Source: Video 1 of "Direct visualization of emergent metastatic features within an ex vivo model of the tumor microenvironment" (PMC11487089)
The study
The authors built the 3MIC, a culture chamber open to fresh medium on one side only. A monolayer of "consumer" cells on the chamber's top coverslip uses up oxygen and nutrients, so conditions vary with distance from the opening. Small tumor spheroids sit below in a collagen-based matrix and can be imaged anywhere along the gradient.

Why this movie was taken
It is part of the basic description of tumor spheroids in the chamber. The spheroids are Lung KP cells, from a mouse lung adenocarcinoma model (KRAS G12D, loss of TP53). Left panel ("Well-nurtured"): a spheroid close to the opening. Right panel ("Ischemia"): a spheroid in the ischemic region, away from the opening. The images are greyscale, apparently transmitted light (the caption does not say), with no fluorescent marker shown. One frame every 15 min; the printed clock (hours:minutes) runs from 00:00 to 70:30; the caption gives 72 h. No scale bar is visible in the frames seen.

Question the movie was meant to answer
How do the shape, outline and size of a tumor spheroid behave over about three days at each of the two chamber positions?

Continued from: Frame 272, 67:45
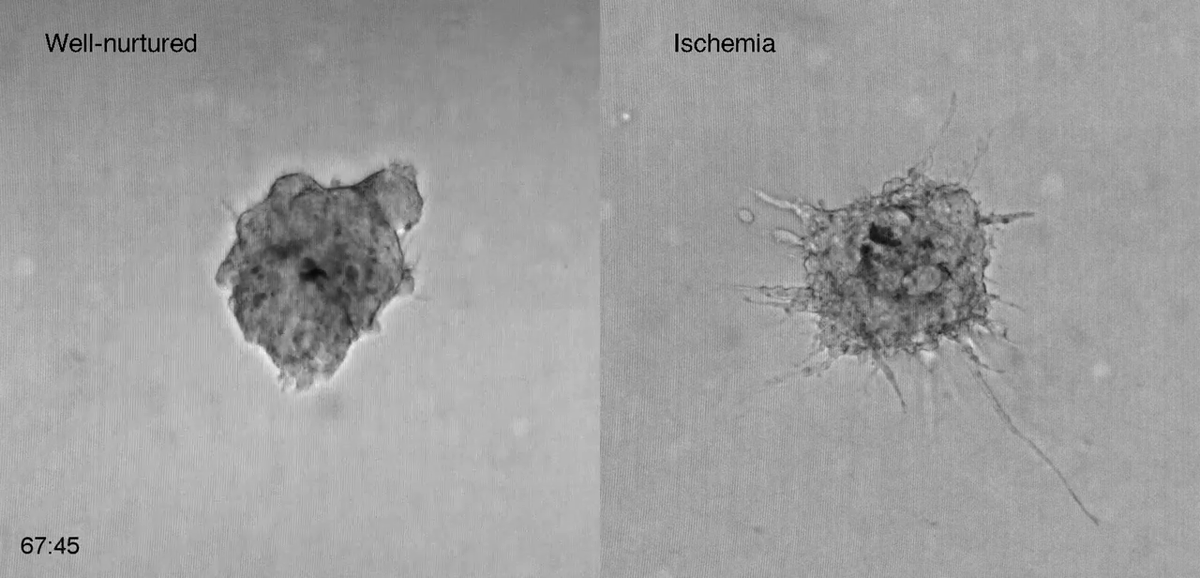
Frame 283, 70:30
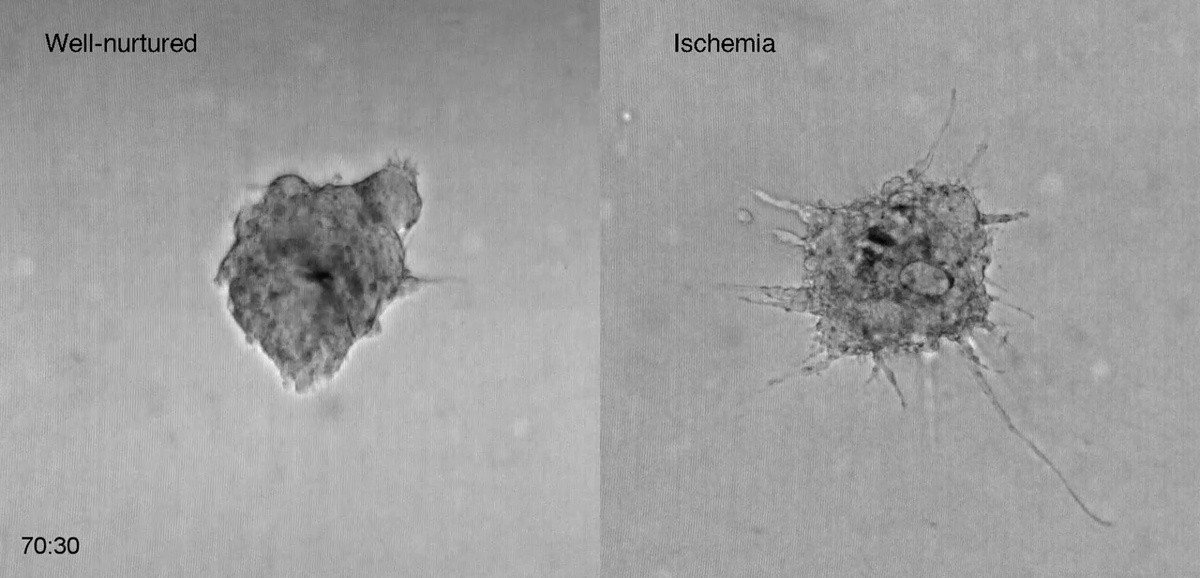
The well-nurtured tumor resumes probing: from the tuft beside its former emigrant a fine process lengthens mainly between 68:15 and 69:30, then holds. No cell body follows, so tip adhesions probably gain a hold without overcoming the grip on neighbours. A lower wedge sharpens into a spike near 70:00 but largely withdraws by 70:30.

The ischemic tumor keeps its long processes. The longest inches forward with its tip bending sideways, perhaps following a collagen fibre, and slightly exceeds a tumor diameter, while one of its two top processes draws in. The bulb stays rounded, granular and still, more like a fragment or dying cell than a migrating one. Inside the body, the pale compartment gains a sharp dark rim by 69:00 and stretches to about a quarter of the tumor's diameter; a swelling vacuole, fluid-filled space or rounded cell could explain it.

By the end, both tumors cover roughly twice their starting area. The ischemic one is far more protrusive, but mass dispersal never appears, and one spheroid per condition cannot establish ischemia as the cause.

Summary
KRAS-driven, p53-null tumor cells keep a cohesive cluster through adhesion to neighbours while outer cells push and pull on the collagen matrix. Both spheroids start compact and nearly equal in size. By 21:45 the ischemic tumor protrudes on several sides and becomes angular, probably under traction; from about 36:45 it extends processes around most of its margin. A refractile body pinches off its upper-left arm, is free by 49:00 and moves half a tumor diameter in steps by 51:15, then stalls and shrinks, so a viable migrating cell is likely but unproven. A second body is left stranded as its arm withdraws. One lower process grows in a burst after 61:15 to about a tumor diameter and remains at 70:30.

The well-nurtured tumor protrudes less. Its would-be emigrant forms by 27:45, stays attached and withdraws its process after 54:45; a new process extends beside it after 68:15. Domes and buds make the outline lobed.

Both bodies enlarge steadily: from 00:00 to 70:30 their mean diameters grow by about two-fifths and their projected areas roughly double. Division, spreading or loosening could contribute.

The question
The movie answers this partly. The well-nurtured spheroid goes from lobed to rounded, then to an irregular, bumpy body tapering at its lower pole, with few, mostly short-lived spikes. The ischemic spheroid goes from round to angular, with many long, persistent processes (21:45, 48:45, 66:30, 70:30 against 00:00). Both enlarge by a similar amount, so the clear difference is in the outline rather than size. Neither disperses. One spheroid per position cannot show that ischemia is the cause, and projected area does not give volume or cell number. A companion migration-tracking movie from the same study shows the same contrast in another pair: a compact spheroid in good supply and long processes in ischemia.

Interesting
First, the ischemic body expands as much as the well-nurtured one, but probably for a different reason. In a companion FUCCI movie of the same study, the signal that normally marks S/G2/M cells rises to about three-tenths of the labelled area in the well-nurtured spheroid by 46 h, yet stays near one-twentieth in the ischemic one. Spreading and loosening may therefore explain much of the ischemic expansion here. I am fairly sure of the expansion, less sure of its cause. Volumetric imaging with nuclear, EdU and death markers would test it.

Second, the process at 70:30 in the well-nurtured tumor starts from nearly the same site and in nearly the same direction as the emigrant's at 48:45. It may reuse a collagen track, or a cell there may stay polarized. The site match is convincing; the mechanism is a guess. Collagen reflection imaging with sparse membrane labelling could distinguish them.

Third, a round, pale compartment inside the ischemic tumor, about a tenth of its diameter at 57:45, reaches about a quarter along its long axis at 70:30, with a sharp rim. It could be a swelling vacuole, a lumen or an engulfed cell. The gradual growth over 13 hours makes a focus shift alone unlikely. Z-stacks with membrane, lysosome and fluid-phase dyes would test this.

